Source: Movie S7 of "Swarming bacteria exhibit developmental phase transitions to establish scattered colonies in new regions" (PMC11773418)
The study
The authors grow Capnocytophaga ochracea, a human oral bacterium that glides using the Type 9 secretion system, on agar under anaerobic conditions, film its swarms for days, and measure their motion with particle image velocimetry (PIV).

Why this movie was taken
It turns a stereoscope time-lapse (Movie S1) into a map of local speed. Strain ATCC 27872 was inoculated as a 5 µl spot on Trypticase Soy-yeast extract-hemin plates with 1% agar, at 37°C. Single panel. Each coloured square is the PIV speed at one grid point (8 image pixels apart), an average over a local group of cells, smoothed over 10 frames; it is not cell density or fluorescence. No colour bar is shown; dark blue is presumably slowest and green, yellow to red faster. Source images were taken every 5 min; the printed clock, apparently hours after inoculation, runs from 24 to 54 hr. No scale bar. The supplement lists Movie S1 as ending at 55 h, a small mismatch.

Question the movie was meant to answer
How is speed distributed across the swarm, and does this change with time?

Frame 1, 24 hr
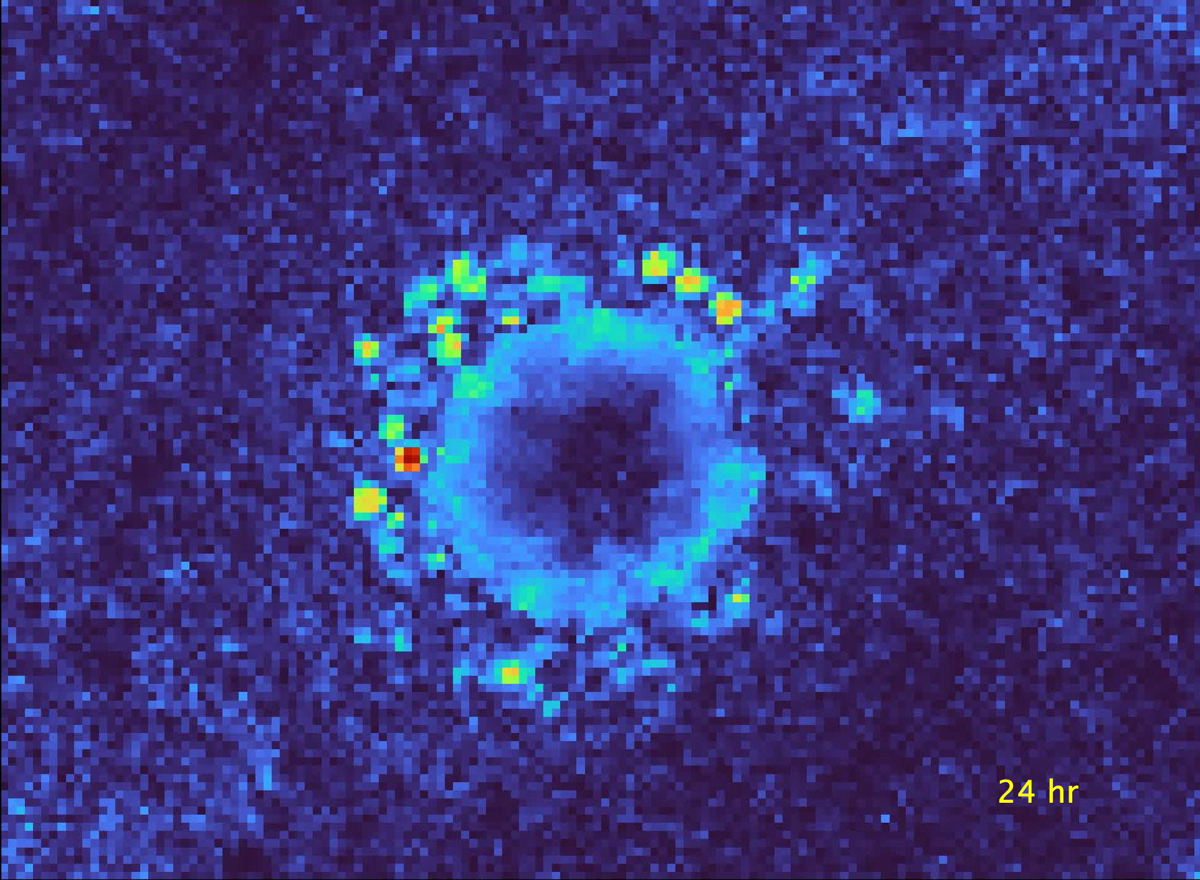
*Capnocytophaga ochracea* is a slender, rod-shaped oral bacterium with no flagella, so it spreads over agar by gliding. In related gliding bacteria, a motor in the inner membrane, powered by the proton gradient, drives adhesins such as SprB along the cell surface. The Type 9 secretion system exports those adhesins, and the cell moves when they grip the substrate. On soft, moist agar many gliders in contact can move as a group, while growth supplies more cells and adds outward push. The movie asks where in such a swarm the groups move fastest, and whether that pattern shifts over 30 hours.

At 24 hr the dense colony is already divided by activity. Its centre barely moves, while a closed belt around it moves at intermediate speed, rising toward its outer side. Companion velocity vectors of this swarm point almost straight outward all round the belt, so it is the colony's margin spreading, by growth, gliding or both. The centre has clear mottled texture in the companion time-lapse, so its cells really are nearly still as a mass, probably through crowding, nutrient depletion or attachment. Just beyond the belt, small separate patches reach the highest speeds, more of them on one flank. They may be small groups of cells pushing onto fresh agar, though isolated peaks could be tracking errors. With images five minutes apart, the map follows such groups and their edges, not single cells, which glide about 20 µm per minute in the related *C. gingivalis* (PMC10434198). The weak speckle farther out is probably measurement noise.

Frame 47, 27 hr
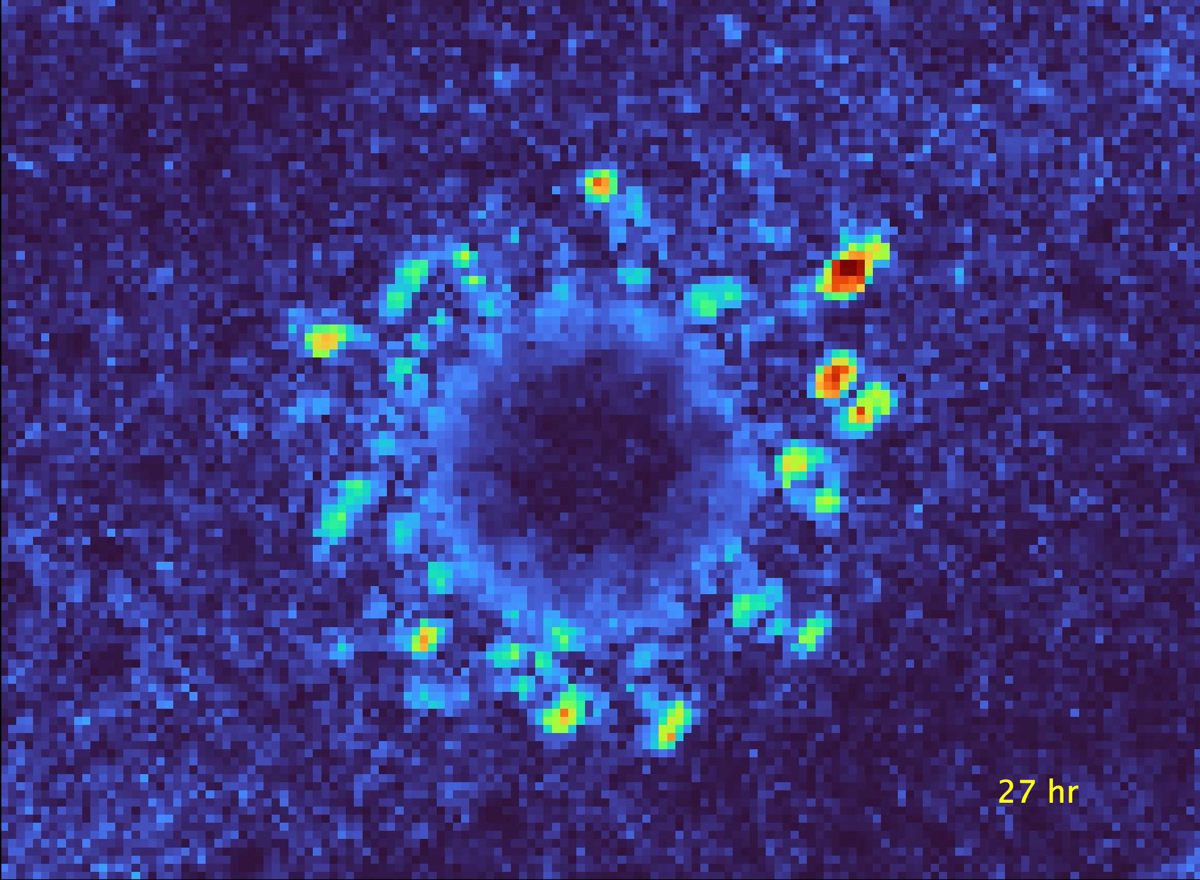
The dense colony is settling while the groups around it carry the motion outward. The quiet centre widens into the belt, whose mapped speed falls to about half as the colony's edge advances only about 6%. Its mottled texture stays fixed in the companion time-lapse, so these cells have largely stopped shifting as a mass, probably as they crowd and use up nutrients. The surrounding speckle does not dim in step, which argues against a simple change of colour scale.

Beyond the belt, fewer, larger patches stand out, typically about 1.8 colony radii from the centre, against 1.4 at 24 hr, and the fastest activity passes from one flank to the opposite one. Several patches there persist for hours, so random tracking errors, raised earlier, now look unlikely. Some split into paired lobes or a curved band around a slower core. In the time-lapse the clearest pair is the two sides of a small ring, and the vectors carry those sides mainly apart, so the ring is widening as its cells spread. Cells may also circulate inside it, as in the vortex-like swarms of *C. gingivalis* (PMC10434198), but five-minute tracking of a ring's edge would miss that.

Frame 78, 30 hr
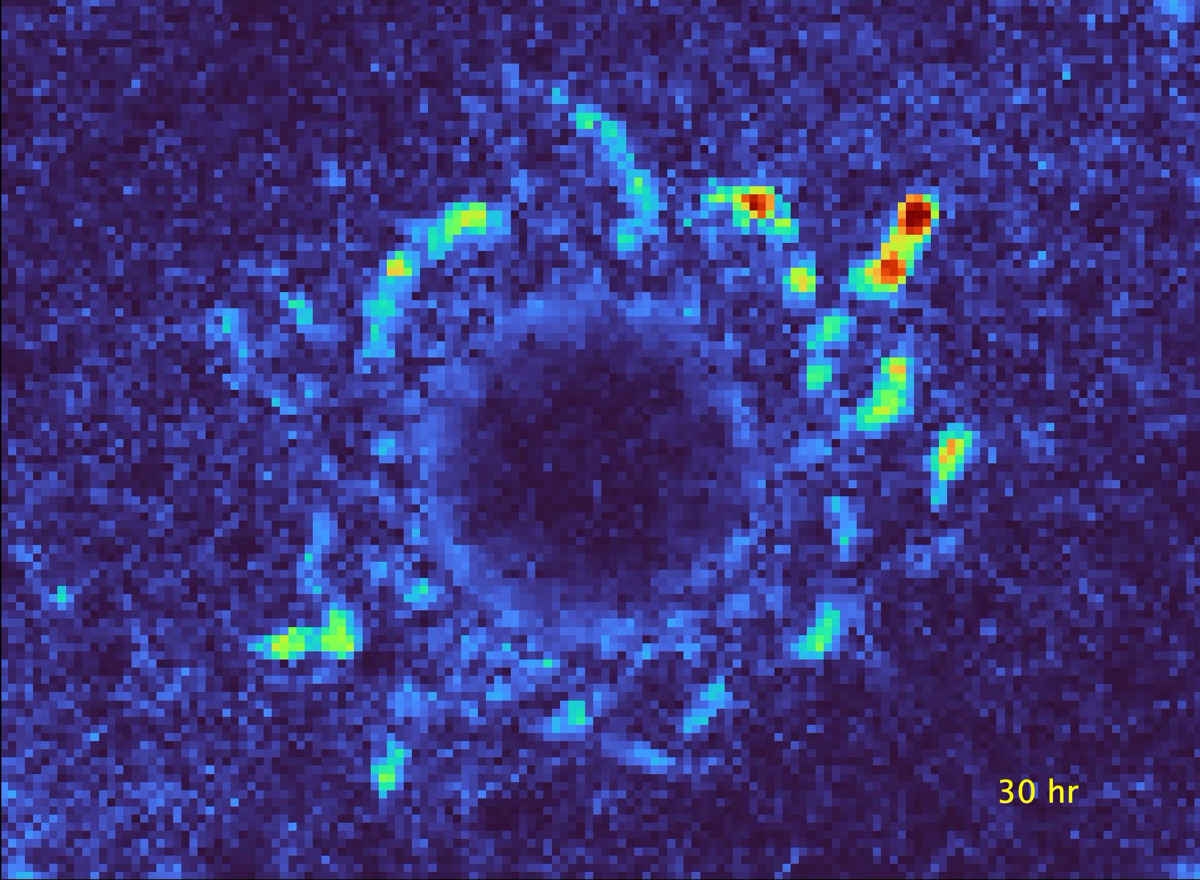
The swarm is giving up motion from the inside out while its fastest groups work farther from the centre, now typically at about 2.2 colony radii. The quiet core widens steadily to take over most of the belt, leaving a thin, slow rim whose outer boundary hardly moves. Cells there are probably becoming packed or nutrient-limited.

Outside it, many small patches beside the belt fade, and the survivors lengthen into streaks and curved bands lying farther out. One band bends around the colony, while others run obliquely or nearly radially, so motion is not one uniform ring. Companion vectors show the main streak moving mostly across its own length, so it is a ridge of cells sweeping broadside, probably the edge of a spreading patch, and not a stream pouring outward along its axis; flow along a uniform ridge would be hard to detect. The same flank stays fastest: its main streak stretches, turns and shifts outward over hours, and a new outlying streak strengthens nearby. That persistence suggests locally favourable conditions, perhaps moisture or cell supply. The close pair, two sides of a small ring, loses its inner side while the outer lengthens, as expected when one side stalls and the other keeps spreading.

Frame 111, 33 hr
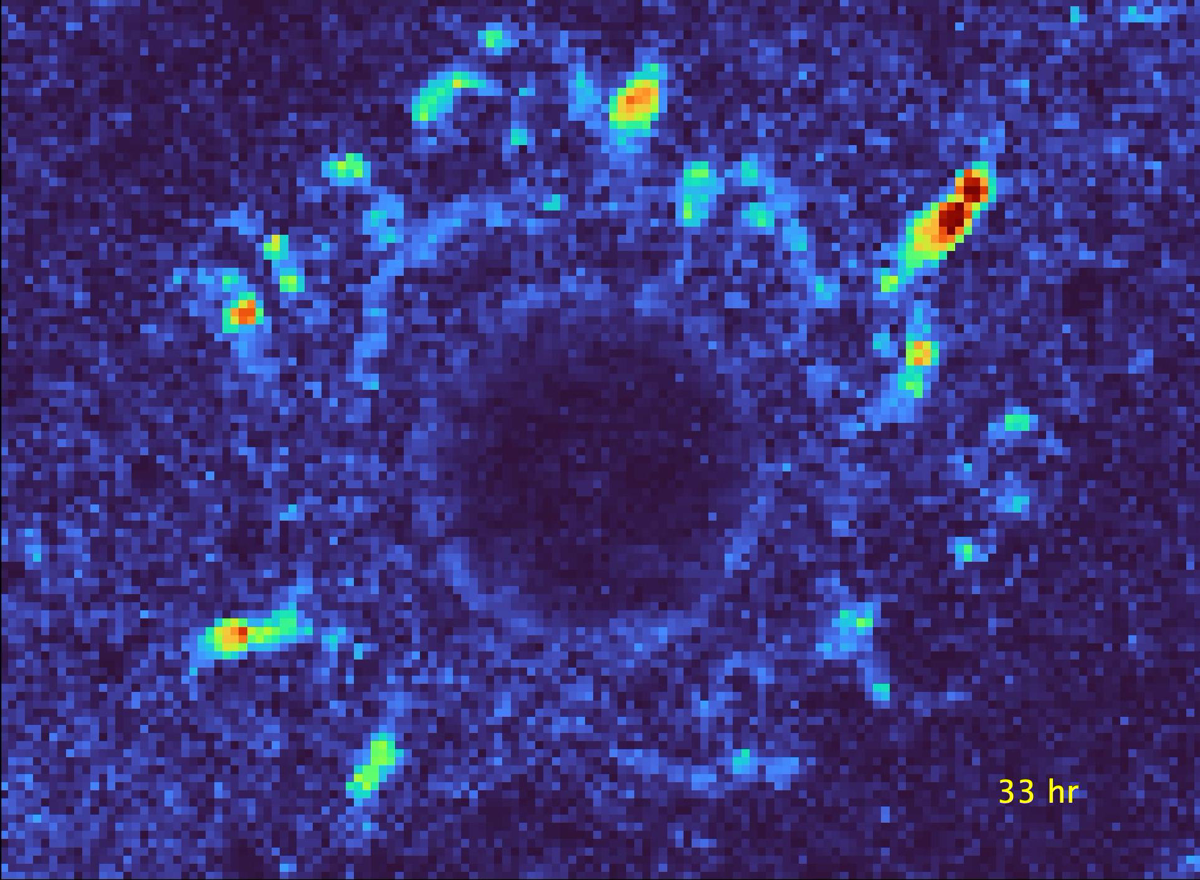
The swarm is handing its activity outward, with inner groups slowing as groups farther from the colony speed up. A curved band beside the old belt fades almost in place, leaving a weak trace, while several faint spots beyond it sharpen into fast patches. In the companion time-lapse the faded band survives as a fixed bright loop, so its cells have stopped there, probably packing or settling. Single groups stall or take over locally, yet the active zone as a whole keeps moving outward at a fairly steady pace, to about 2.6 colony radii.

Elsewhere, ridges of cells visibly advance. The fastest streak lengthens outward over three hours, and its two peaks merge for a time, while its body sweeps mostly sideways. On the opposite flank another streak's outer end speeds up and extends as its inner end fades; its body also sweeps sideways, so it is probably the flank of a spreading lobe, with little sign of a stream feeding a tip. Advance is uneven: one outlying patch breaks into weaker pieces, perhaps as a ridge splits or runs short of cells, and activity on another side dwindles to a faint arc. The belt fades further, with little outward movement.

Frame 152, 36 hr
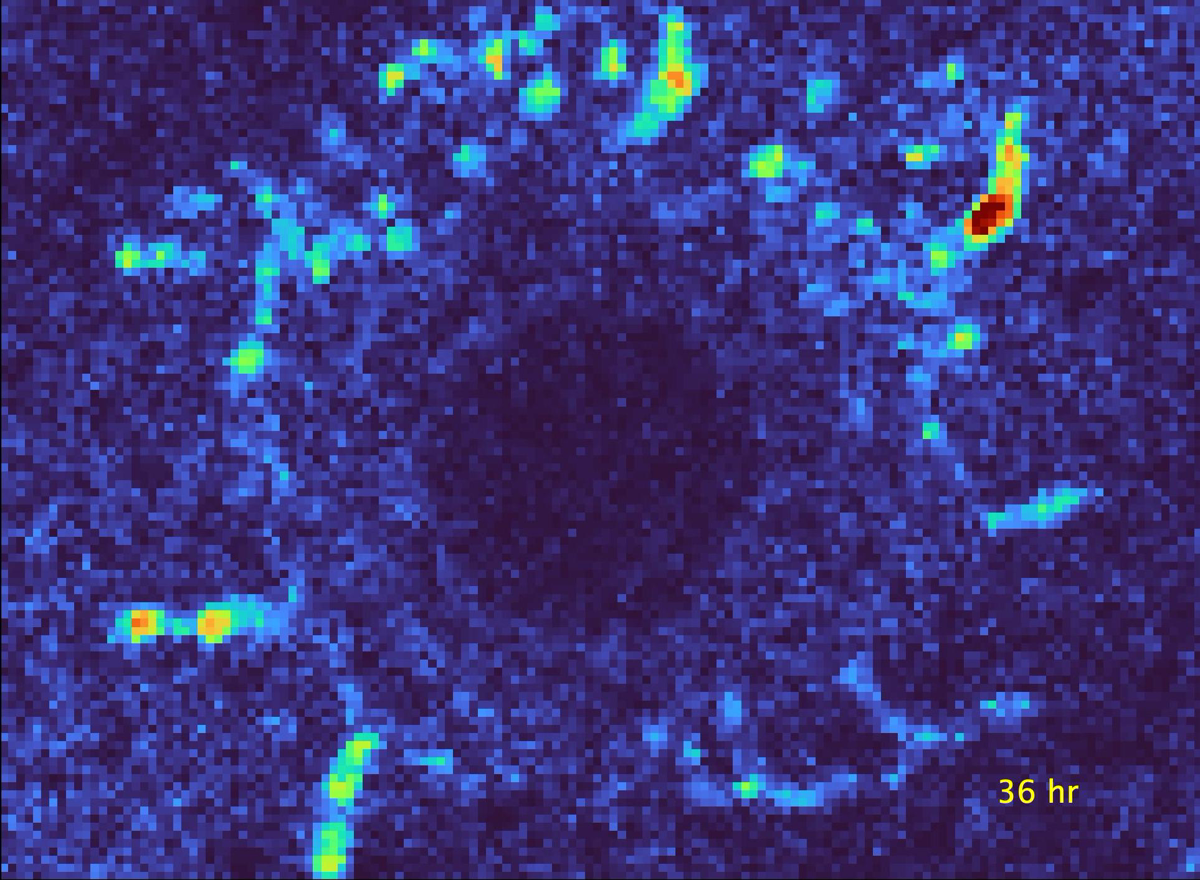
The swarm now advances as separate ridges of cells, while those left behind go quiet. The old belt's rim sinks into the surrounding speckle, so little coherent motion remains there that PIV can detect. Farther out, several streaks lengthen away from the colony. One divides into two fast peaks as its outer end extends, and a neighbour runs to the edge of the field, where any faster tip would be missed.

On the flank where a patch had broken up, the pieces give way to one outward-pointing streak, so that breakup was not simply a group running out of cells. The fastest group briefly links to a slower neighbour, then loses the link while its outer end bends and extends; its peak weakens and recovers, perhaps as cell supply or alignment varies.

Elsewhere, small patches multiply and faint arcs extend and join, probably outlining slower lobes of the front. Companion vectors of this swarm still cross the main long streaks mostly sideways, so those are better read as moving lobe edges than as channels carrying cells outward.

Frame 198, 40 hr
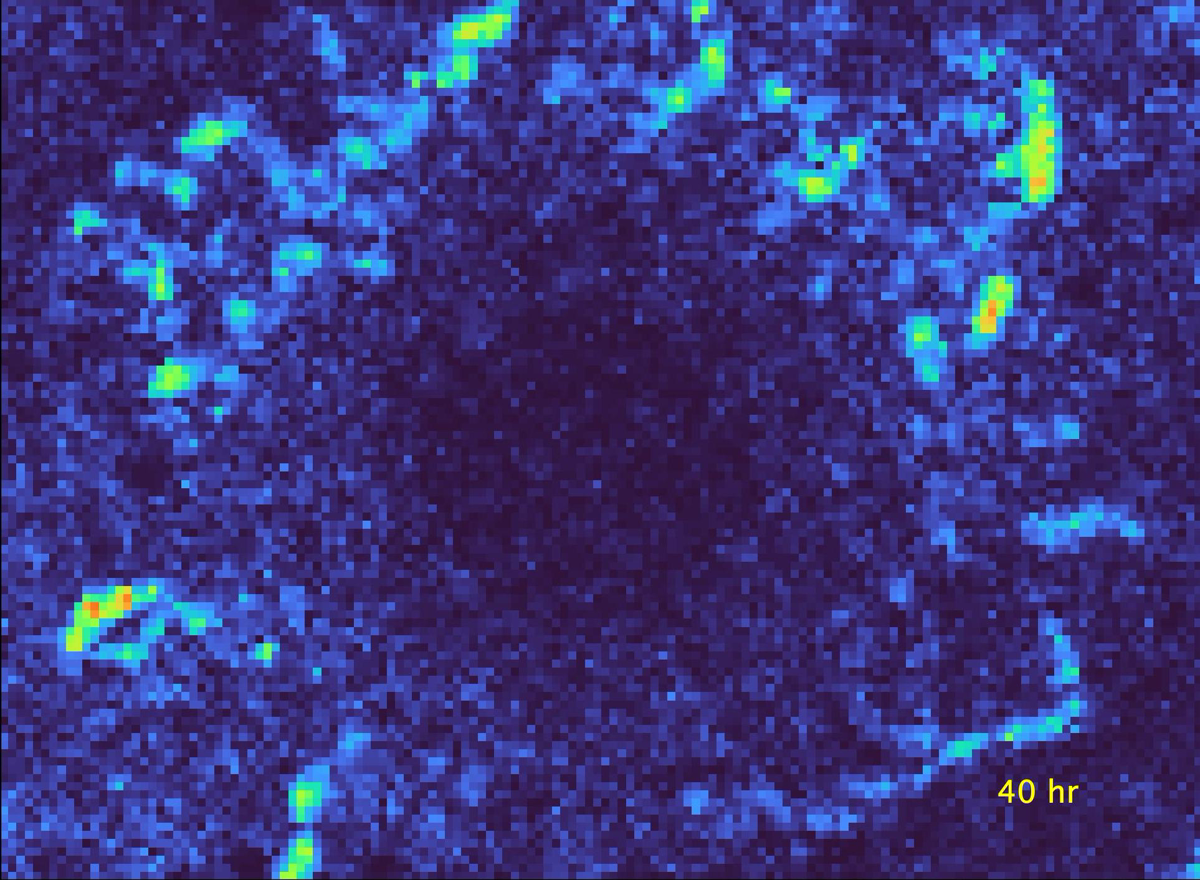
The swarm's moving cells now increasingly trace the outlines of lobes, while the area behind them quiets further. The dark core loses its sharp boundary as low speeds spread beyond it. In the companion time-lapse, bright strands of cells near the colony hold fixed positions, so that area has genuinely settled and is not merely too uniform to track.

On one flank, a branching chain rearranges into a nearly closed loop around slower ground by about 38 hours, then breaks into patches, some lying farther out. Companion vectors point mostly away from the loop's middle, so the loop is a widening edge. On the other side of the colony, faint arcs shift outward and join into a thin, hooked line. Below the broken loop, the two-peaked streak extends, bends and opens into two limbs around a slower gap. These shapes fit active edges around slowing interiors. Cells could also circulate behind an edge, but this map would not resolve them.

The fastest group forks, then loses its side branch and slows, while its main streak persists farther out. Its local advantage is probably fading as cells spread or supply falls.

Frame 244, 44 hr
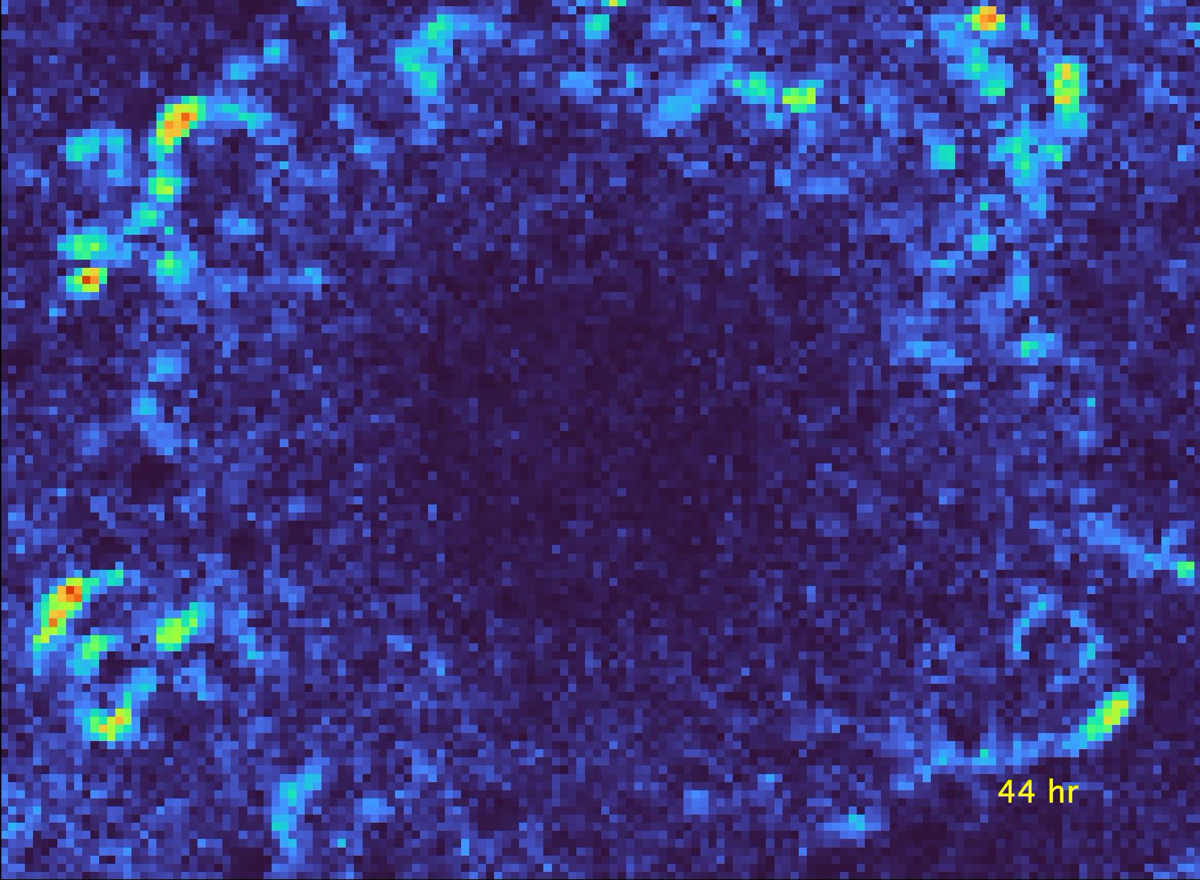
The swarm's front is now a set of curved, outward-bulging bands of gliding cells, each speeding up along part of its outer edge while its colony-facing parts quiet. Where the loop broke up, one patch grows into an arch around slower ground by about 41 hours and is fastest near 41-42 hours. Companion vectors point outward across the whole arch, so it advances broadside as a lobe's edge. Its inner limb then fades, while its outer limb joins a chain of patches whose far end accelerates. Just below, a smaller band curls into a C and weakens.

The two-limbed streak spreads into several roughly nested bands as its outer limb shifts outward and a new arm strengthens. This fits lobes budding at the edge, perhaps as cells reach fresh agar.

On the other side of the colony, the hooked line comes apart: its tip speeds up and advances, its tail fades, and its hook separates into a small, slower ring that persists to 44 hours. The vectors point away from the ring's middle on every side, so it is widening like a small lobe, not turning as a vortex at this scale. In *C. gingivalis*, new circles likewise propagate from the edge of a circular swarm (PMC10434198).

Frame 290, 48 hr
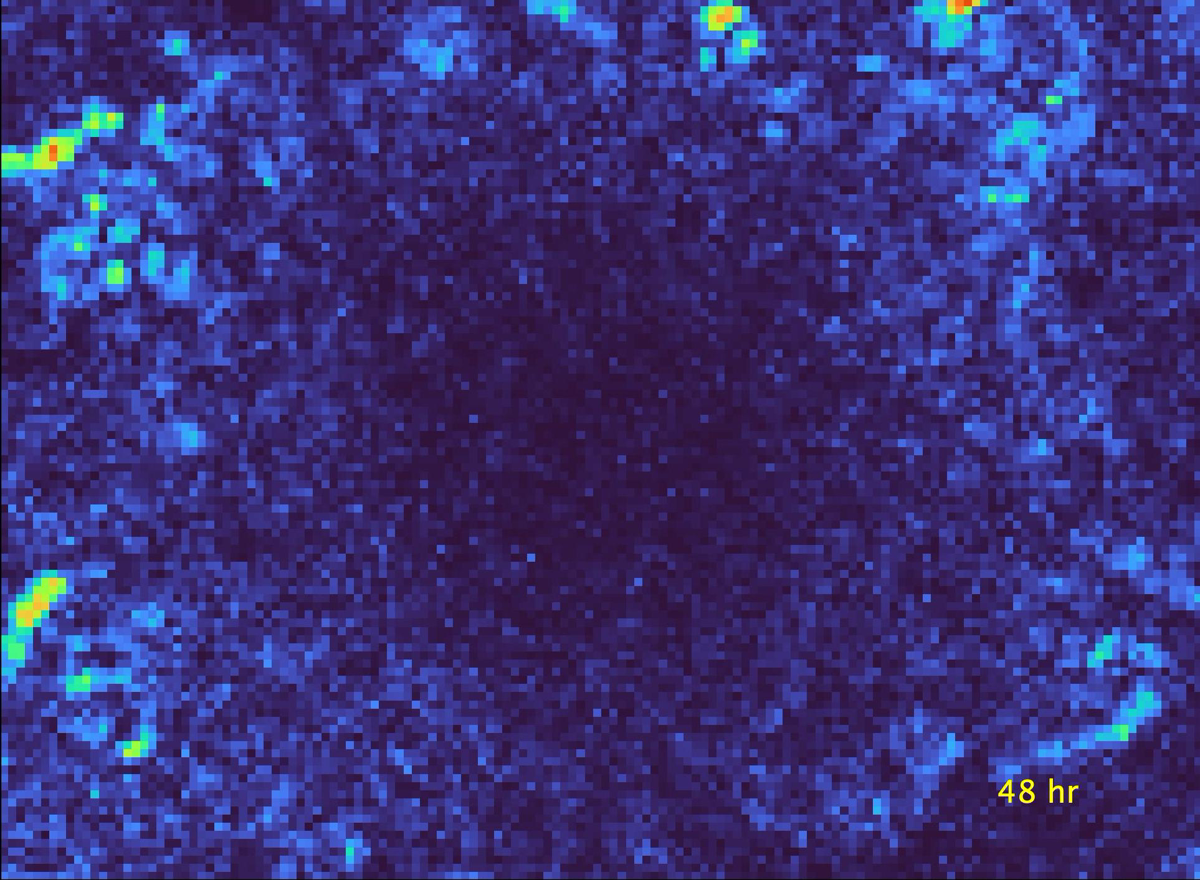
The swarm passes its fastest motion outward again, and several leading groups now reach the edge of the field, so slowing in view does not mean the whole swarm is tiring. Beside the arch, whose peak fades, an outlying group accelerates by about 45 hours and lengthens outward until it leaves the field. Cells behind probably lose room or nutrients, while those ahead still find fresh agar. The outer arc of the nested bands also shifts outward, as its inner bands weaken.

Left behind, slower groups curl up and stall. The chain's once-fast far end closes into a small ring near 46 hours, then breaks into spots by 48. In the companion time-lapse, compact bright clumps gather and stay put in and behind such stalled ridges, so cells are probably condensing where they can no longer advance. Slow circulation around them is possible but not shown. The earlier small ring dissolves within about an hour, as a thin widening edge might. Its neighbouring front tip slows and hooks back toward the colony, its tail fading.

